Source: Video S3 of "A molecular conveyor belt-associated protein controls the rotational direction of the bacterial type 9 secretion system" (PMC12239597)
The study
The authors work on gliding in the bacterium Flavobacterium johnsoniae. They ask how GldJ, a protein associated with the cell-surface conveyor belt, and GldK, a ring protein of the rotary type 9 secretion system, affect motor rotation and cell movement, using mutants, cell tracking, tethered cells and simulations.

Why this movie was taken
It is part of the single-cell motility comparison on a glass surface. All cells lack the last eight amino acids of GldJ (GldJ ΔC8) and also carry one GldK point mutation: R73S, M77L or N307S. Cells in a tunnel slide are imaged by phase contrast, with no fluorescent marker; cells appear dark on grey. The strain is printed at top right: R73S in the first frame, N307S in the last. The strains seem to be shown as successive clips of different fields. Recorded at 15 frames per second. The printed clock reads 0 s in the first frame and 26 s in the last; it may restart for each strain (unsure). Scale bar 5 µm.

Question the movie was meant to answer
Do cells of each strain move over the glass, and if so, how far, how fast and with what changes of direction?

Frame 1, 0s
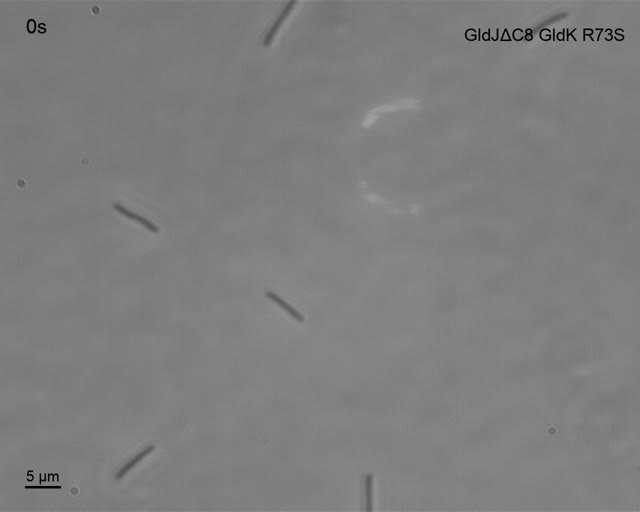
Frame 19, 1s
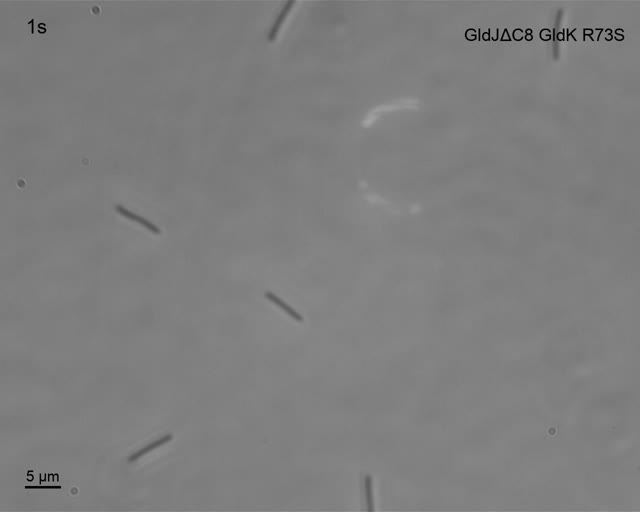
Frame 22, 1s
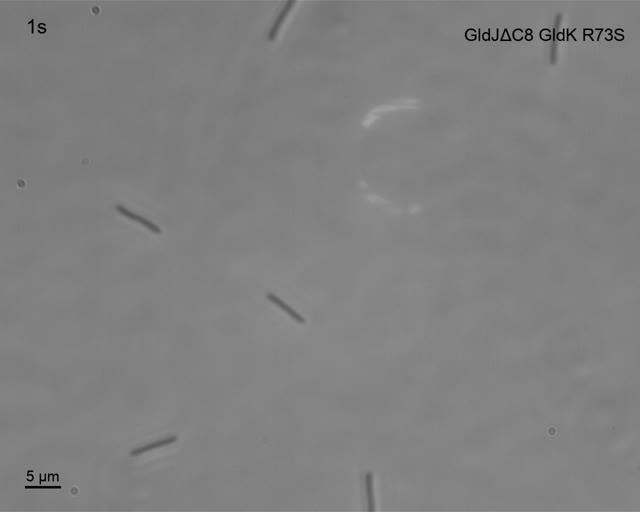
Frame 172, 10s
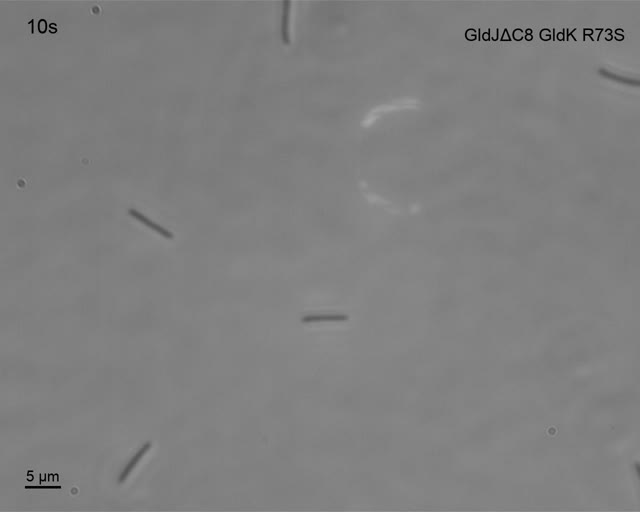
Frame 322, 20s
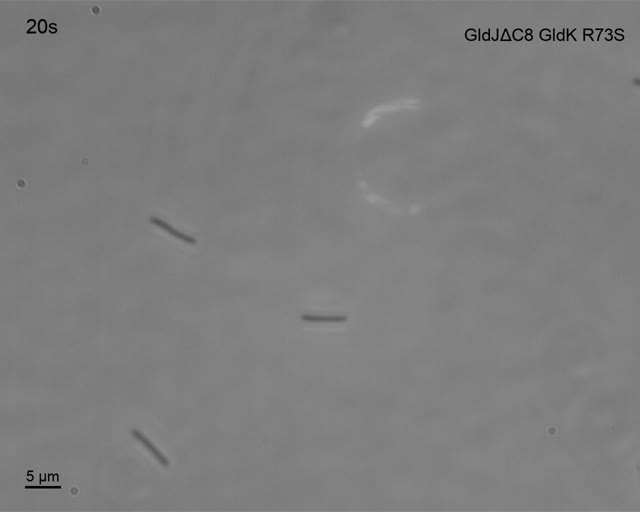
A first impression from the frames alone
Slow yaw of gliding cells is mostly counterclockwise, while abrupt jumps go either way. The notes conclude that swings have no consistent handedness, but the sampled frames suggest that slow turning does. The N307S far-right rod turns counterclockwise by roughly 200° over the clip, with no clear reversal between sampled frames. The R73S label-side rod turns about 165° counterclockwise while leaving. The R73S rod near the scale bar turns about 70° counterclockwise between 1 and 15 s, before its fast counterclockwise spin. The N307S upper rod jumps about 60° clockwise at 12–14 s, then turns back counterclockwise by about 70° over 12 s. A helical track touching glass could give a steady chiral torque while grip changes add random jumps (inference). Exceptions exist, such as the N307S upper-left rod at 3–8 s and the R73S rod near the scale bar after 21 s. The sample is small and the pattern was picked out afterwards.

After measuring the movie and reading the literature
Leftward turning bias does not repeat across movies
In this one movie 12 of 14 slowly turning bacteria drifted counterclockwise, but in twelve other clips from the same study only 12 of 36 did, so the bias is most likely a small-sample pattern rather than a built-in handedness.

The control this claim needs, wild type and a non-gliding strain on glass, is not among these movies. Replication in other cells could be tested, and it failed.

Flavobacterium glides by pulling adhesins along a helical track, so a cell lying on glass might feel a steady twist. The first reader saw one, mostly counterclockwise, in three GldJ ΔC8 GldK mutants.

I tracked body angle at 5 Hz. The sign was checked on synthetic rods and on the authors' CW and CCW labels in Video S9. In this movie the excess is really in the pixels: 12 of 14 cells with more than 10 degrees of slow turning went counterclockwise, and all three fields lean that way, at every window and cutoff tried. Four stuck-like rods turned about 1 degree at most.

The slow-versus-abrupt picture is weaker. The showcase N307S far-right rod did turn about 205 degrees, but mostly in one-second bursts; only 14 to 35 degrees came slowly. More than half of the R73S label-side rod's turn came in its first 2.4 s, and the N307S short rod reversed. Fast turning was 7 counterclockwise to 4 clockwise here, and 29 to 17 over all movies.

Videos S5 to S8 give 12 more fields and 76 cells, all labelled GldJ ΔC8 and most with the same GldK mutations. Slow turning was 12 counterclockwise to 24 clockwise, with 3 of 12 fields positive; all 97 cells gave 24 to 26. Held-out GldK-suppressor strains alone gave 10 to 21. Nor do cells keep their sign between halves (22 of 57). Mirroring is unlikely, since fields sharing camera dust have both signs.

Three results cut against a pure chance reading. The main movie differs from the rest (clip permutation p=0.009). Its second halves are counterclockwise in 10 of 11 mobile cells. Held-out cells lean clockwise at some cutoffs (p=0.012), though not without a cutoff. The movie was chosen for its pattern, so I read this as chance plus field-to-field variation (inference). A strain effect of the secondary ACP or LuxR mutations remains at about 4%. The cause of the yaw is untested.

The paper does not analyse turning of gliding cells (Fig 2, S3). It reports tethered motors, mostly clockwise in these evolved strains. The nearest paper opened, PMC9870892, concerns roll about the long axis, not yaw. Two key earlier papers were not openly readable.

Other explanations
1. Steady chiral torque from a helical track (first reader): about 4%. For: 12 of 14 in main. Against: 12 of 36 in held-out cells, no persistence (22 of 57), main example turned in bursts.
2. Real strain or session effect, CCW only without the ACP/LuxR secondary mutations: about 8% together (strain alone about 4%). For: main vs rest difference. Against: authors find these mutations do not change motility; only three 27-s fields.
3. Display mirroring hides a common bias: about 3%. Against: the same camera dust positions recur in main R73S/M77L and clips of S5, S7, S8, and those clips have both signs (+19, +10, -20, -7, -21, +20, -8). Mirroring of the dimmer session is not excluded.
4. Flow, stage rotation or measurement error: about 3%. Against: 4 stuck-like rods turn at most 1.2 deg net. Residual flow was not measured.
5. Single-motor tethering: about 2% for the slow bias, though it may give some fast spins. Against: evolved tethered motors are mostly CW (Fig S4), opposite to the CCW excess.

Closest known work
Nearest opened: PMC9870892 (passages): gliding F. johnsoniae rolls CCW about its long axis seen from the rear, with left-handed SprB flow. This is roll, not yaw in the plane of the glass; it notes another group reported right-handed motion. What is left as new: nothing that survives replication.
PMC12239597 (source, opened): same strains; handedness of tethered motor rotation, not yaw of gliding cells.
PMC13104615 (opened, passages): review; right-handed spiral adhesin motion, no yaw bias in passages read.
PMC12956854 (search abstract only): filamentous cyanobacteria turn right while gliding; other organism.
PMC13056149 (search abstract only): gliding diatoms change path curvature by switching contact sites.
PMC4319542 and PMC5018149: not in the open collection, not read. From memory only: counterclockwise vortices in Flavobacterium monolayers; searches did not find that paper.

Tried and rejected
Three windows by four cutoffs: main always CCW; held-out never significantly CCW (at most 26 vs 24 or 26 vs 25, without cutoff). Mobile or far-displaced cells only: no rescue. Block sign-flip null: main exceeds it, before allowing for selection. Half-to-half persistence: none overall. Mirroring via camera dust and S9 labels: does not explain the reversal. The main cell set omits some edge and touching rods; the label-side rod was tracked separately. A check failed on an import and was rerun as a check. Not run: wild type or a non-gliding strain on glass (no movie), residual flow, frames between every third.

